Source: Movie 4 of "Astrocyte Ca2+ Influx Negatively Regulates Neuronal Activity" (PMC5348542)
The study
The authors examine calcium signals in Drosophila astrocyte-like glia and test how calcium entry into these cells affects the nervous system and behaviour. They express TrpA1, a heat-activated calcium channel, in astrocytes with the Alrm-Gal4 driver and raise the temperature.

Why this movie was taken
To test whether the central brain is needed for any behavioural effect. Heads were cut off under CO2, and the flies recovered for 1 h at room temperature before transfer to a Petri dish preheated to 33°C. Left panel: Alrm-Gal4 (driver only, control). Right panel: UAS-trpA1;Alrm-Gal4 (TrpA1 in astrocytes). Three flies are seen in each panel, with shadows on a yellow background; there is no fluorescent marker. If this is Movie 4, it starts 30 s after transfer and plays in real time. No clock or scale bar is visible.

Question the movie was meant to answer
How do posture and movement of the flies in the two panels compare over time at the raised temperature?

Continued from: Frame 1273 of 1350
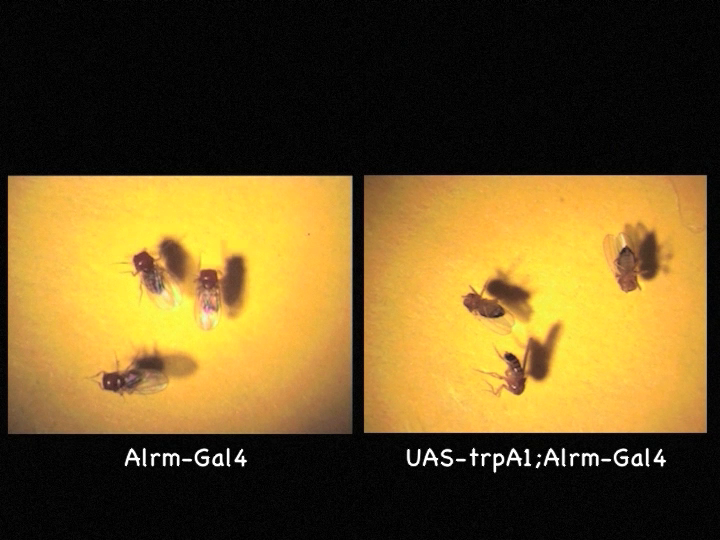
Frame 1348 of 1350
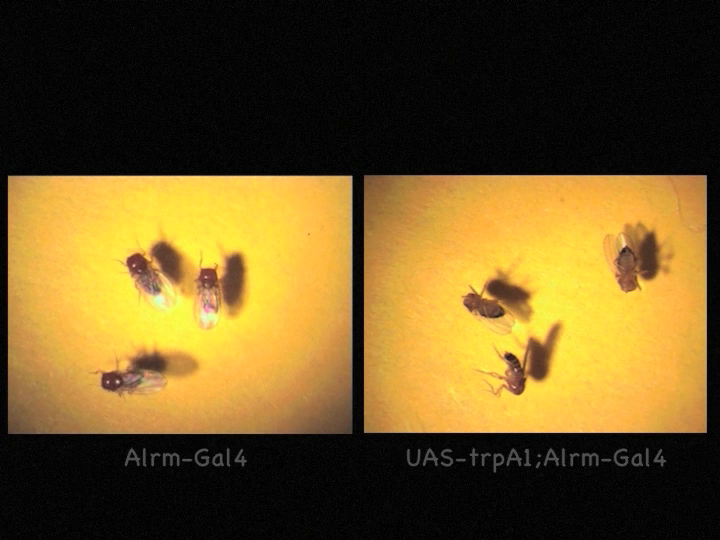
The three TrpA1 cords stay in the quiet state that followed their outbursts: all three flies remain down, the last-flung one on its back with its wings parted, and none shows clear leg, wing or abdominal movement. The longer silence fits lasting depression of motor output, through seizure-like exhaustion or renewed suppression by astrocyte calcium, rather than a brief pause between bursts.

The control cords still coordinate movement with support. The former wing-spreader swings its outstretched legs in and reaches a foreleg forward while turning slightly. The separate fly draws its foreleg in as its wings swing across its abdomen, then extends the leg again, repeating its earlier linkage of foreleg, wings and trunk. The third re-poses its forelegs.

Over the movie, controls adjust limbs while upright, whereas TrpA1 flies go from sparse leg flicks and near-stillness through violent, uncoordinated bursts to quiet, overturned. Because all are headless, the brain is not required, which points to astrocytes in the ventral cord. Neither calcium nor neural firing was measured here.

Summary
These flies are headless, so the ventral nerve cord alone drives their legs, wings and abdomen. TrpA1 should let calcium into Alrm-positive astrocytes at 33°C, altering the synapses they surround. Times are frame numbers, because no clock is visible.

The driver-only cords kept combining support with movement. They flicked forelegs through much of the film, once in a bout resembling front-leg rubbing (574–655), folded a spread wing (349–352), linked foreleg, wing and trunk movement (655–664, again by 1348), and ran a long bout of wing turning and opening, probably grooming (about 860–1040), always upright.

The TrpA1 cords moved little at first. One fly flicked a foreleg in short bouts until about 410 and worked both forelegs at 442–478, then stopped; two made slight body shifts (about 400–520) and one shifted again by 835. One fly was flung aside at 910–913, the second broke its stillness at 958–961 and was down by 967, and the third was flung over at 1048–1051. The third struggled, with blurred wings, to about 1170. All three then lay quiet to 1348. Astrocyte calcium probably first lowered and then destabilised thoracic output, but the movie reports posture, not firing.

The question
Controls stayed upright, moving limbs and occasionally their trunks, with little travel. TrpA1 flies began upright but moved much less (1–907), then showed abrupt, uncoordinated outbursts (910–1170), lost posture, and ended motionless (about 1180–1348). All three stayed down, the last on its back.

The movie answers the posture and movement comparison clearly for these six flies; frames 1, 835, 1057 and 1348 show it best. One control was also almost motionless from about 950 to 1150, so loss of footing separates the groups better than stillness. In the same paper's movie of intact flies, TrpA1 flies likewise gather at the vial floor while most controls stay high on the walls. The mechanism is only partly answered: three flies per group, no untreated temperature comparison, no UAS-only control and no touch test limit it. The brain is dispensable for the effect, but astrocytes of the cord are implicated only by elimination.

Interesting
1. All three TrpA1 flies erupted within about 140 frames after some 900 mostly quiet ones. Astrocyte calcium may push cord excitability over a threshold, perhaps through altered GABA or glutamate clearance; in another glial class, cortex glia, raised calcium predisposes flies to seizure-like behaviour (PMC6510531). Moderate confidence; one fly's movement might have triggered another. Test single, isolated flies, with calcium imaging and motor neuron recordings, while altering GAT or Eaat1.

2. The third fly was launched within three frames, then its wings blurred. The cord may trigger jump and flight muscles without the brain's giant-fibre drive. Low to moderate confidence, because the muscles were not identified, the blur is one exposure, and cut descending axons could still discharge. Record from the jump and flight muscles in headless flies, and silence their motor neurons.

3. The three fallen flies held almost unchanged leg and wing postures from about 1180 to 1348, two of them nearly so from 1060. This could be tonic contraction, exhaustion or suppression. High confidence in the stillness, low in its cause. Probe leg reflexes, record muscle activity, and cool the flies to test recovery.

